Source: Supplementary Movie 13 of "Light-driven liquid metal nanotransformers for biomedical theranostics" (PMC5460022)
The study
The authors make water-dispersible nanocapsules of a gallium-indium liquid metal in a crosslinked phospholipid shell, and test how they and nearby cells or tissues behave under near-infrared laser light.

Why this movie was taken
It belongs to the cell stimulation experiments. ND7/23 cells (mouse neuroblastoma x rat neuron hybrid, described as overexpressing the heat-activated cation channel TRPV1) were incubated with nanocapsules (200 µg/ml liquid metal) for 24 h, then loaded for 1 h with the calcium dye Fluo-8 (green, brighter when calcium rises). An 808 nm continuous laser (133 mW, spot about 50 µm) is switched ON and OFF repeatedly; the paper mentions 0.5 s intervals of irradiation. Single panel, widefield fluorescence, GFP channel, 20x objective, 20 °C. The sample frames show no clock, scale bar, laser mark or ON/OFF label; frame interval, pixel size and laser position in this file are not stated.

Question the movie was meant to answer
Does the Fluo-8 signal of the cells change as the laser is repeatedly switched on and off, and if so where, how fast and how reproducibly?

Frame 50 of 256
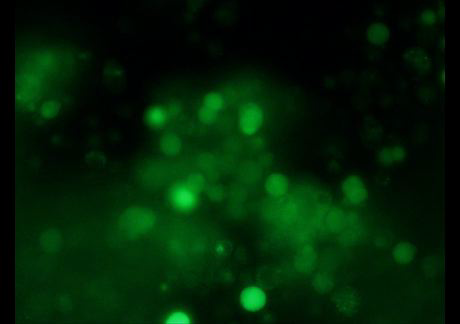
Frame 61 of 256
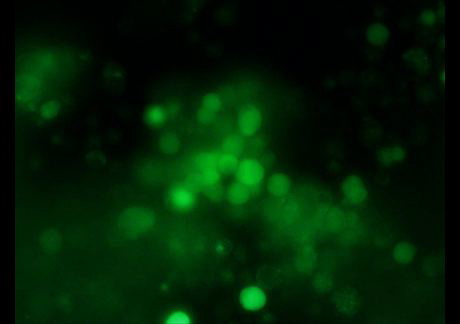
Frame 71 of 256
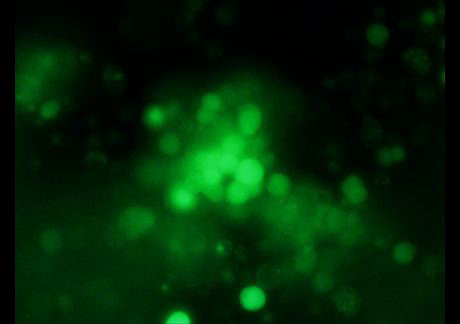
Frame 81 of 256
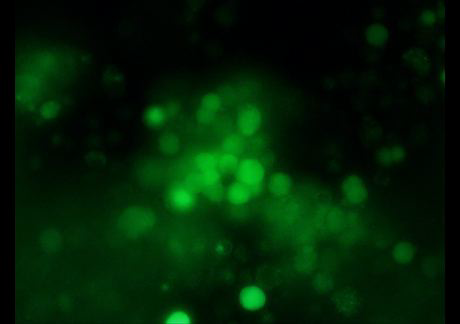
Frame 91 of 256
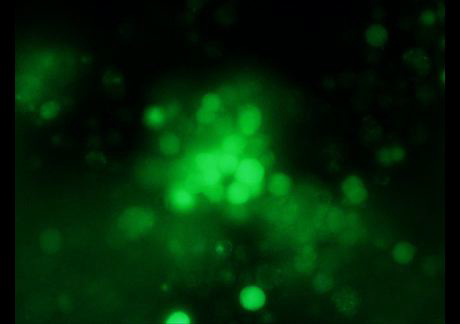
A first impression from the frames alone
Fluo-8 steps run opposite to the expected stimulation: probable ON phases are dim and OFF phases bright. The first change after a long flat baseline is a dip centred on the group, and bright states arrive later in single-exposure jumps shared by unrelated cells. Falls and jumps then repeat in the same place with an outward gradient, and the gap opens and closes with them. Calcium pumps would not empty and refill many cells in one exposure. Inference: most of the repeatable modulation is heat changing the dye, so counting bright flashes as calcium responses would overstate repeated stimulation and place it in the wrong phase. The true repeated calcium component may be small after the first two or three pulses.

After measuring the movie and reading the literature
Laser-switched "calcium flashes" probably occur when laser is off
In a movie said to show calcium channels opening and closing with each laser pulse, the cells very probably go dim each time the laser comes on and brighten when it goes off, most likely because heat temporarily weakens the dye image, while a slower calcium rise builds up underneath.

What could not be tested comes first. Movie 13 carries no laser mark, and there is no calcium-clamped control or temperature calibration of the dye. The phase is inferred from sister recordings; the mechanism is untested.

The pattern itself is clear. After a flat start the first event is a dip around a rising centre: 45 of 57 bright spots fall and two, at the centre, rise. Six jumps and five falls follow. Of 57 spots, 49 have the expected sign at all eleven, though only 30 exceed noise every time. The steps share a centre, fade outward and mirror each other. Near the centre 88% of a step is complete in one exposure, against about 40% at the far edge, in both directions, as expected if heat spreads and drains. A spot's fall at the first dip predicts its later falls (r = 0.94 in 55 spots), so the fall depends on place, not on how bright the cells have since become.

The paper itself supplies the phase. Fig. 9b marks Laser ON and OFF for one long exposure, and fluorescence jumps up at OFF. Measuring Movie 11 in the printed square gives the same shape. There 56 of 60 spots fall at ON and 60 of 60 rise at OFF. HeLa cells in Movie 12 agree in sign, but only about half the spots exceed noise, and that movie has small field-wide brightness changes too. The HeLa picture printed as "Laser ON" shows two bright rings that are absent before the OFF jump. Movie 13 opens like both. Its dim phases are therefore very probably ON, while Fig. 9c labels dim points OFF and bright points ON. Its values fit two stretches of the movie equally well, so only that colour assignment is secure.

A slow rise is also present. Comparing like phases, the centre levels off after about two pulses, while cells further out keep brightening. The first reader's statement that little response remains after two or three pulses holds only for the centre.

Heat dimming the dye image is the best account. Against a simple version, fluo-4 loses only about 15% between 22 and 37 °C, so a 25-30% step needs strong heating, thermal lensing or display exaggeration. Small reversible motion is present. A recooling calcium burst could add a little.

Thermal dips in calcium imaging are known. What remains new is a correction to one published figure.

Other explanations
1. Channels open and close with the laser, bright = ON (Fig. 9c labels), about 4%. For: printed labels; TRPV1 is heat-activated. Against: Fig. 9b has the upward jump at OFF; the first dim phase (52-62), with the centre already rising, would precede the laser; many cells and haze would have to lose their calcium signal within about one exposure.

2. Real calcium uptake during heating and a recooling burst as the main cause, about 8%. For: described with fluo-4. Against: mirror-image maps, equal fractional fall before and after the slow rise (55 spots), outward lag both ways. A minor share in the tails after steps is not excluded.

3. Thermal lensing or defocus as the main cause, about 20%. This is within the heat/optical class and would leave the phase claim intact. For: reported to cause reversible falls; motion of 0.2-0.5 px. Against: light falls over the whole frame (38.2 vs 32.9, frames 67-71 vs 77-81) and inner contrast is higher when dim, although display compression weakens that test.

4. Camera gain or lamp change, <2%. Against: fixed centre, fading outward, lag. Movie 12 does have field-wide steps of a few per cent at frames 12-14 and 157-160 that look like gain or lamp changes; they are separate from ON and OFF but similar in size to many of its weak steps, which weakens Movie 12 as a control.

5. Drift, bleaching, repeated frames: cannot give 11 alternating steps.

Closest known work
Nearest: PMC10871046 (opened). Widefield calcium imaging with a local thermal dip, tied to temperature-brightness calibration and subtracted. Same: reversible local dip mixed with a calcium response. Different: ultrasound, GCaMP6f, mouse cortex.

PMC9371657 (opened): infrared heat pulses on fluo-4 cells; signal falls during heating and bursts after recooling; thermal quenching of G-CEPIA1er recovers at once. Different: no nanoparticles; the fluo-4 fall is mainly attributed to calcium uptake.

PMC13557455, PMC13481085 (opened): thermal lensing gives negative fluorescence deflections during infrared pulses, which are discarded.

PMC10220034 (opened): local heater with Fluo-4 NW, calcium rise; no matching result in passages read.

PMC5768725 (opened): photothermal TRPV1 switch; nothing comparable in passages read.

PMC5072694 (opened): states only that Fluo-4 depends on temperature.

Left as new: that the ON/OFF labelling of this published figure is opposite to its own Fig. 9b and movies. Eight searches found no comment on it; that is a limited search.

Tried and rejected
Camera gain or lamp change as the cause (steps local, lag with distance). Pure lateral movement (0.2-0.5 px). Pure redistribution by defocus (whole-frame light falls). A unique match of Fig. 9c to movie phases (two sequences fit equally). Movie 10 as a calcium-free dye control (transmitted light; gas-like bubbles at the focus at higher power). Suppl. Fig. 21 as a calcium-free dye control (no time course). Using up-steps alone for the lag (confounded by the slow rise; down-steps agree). Calibrated temperature from the steps (display scale unknown).

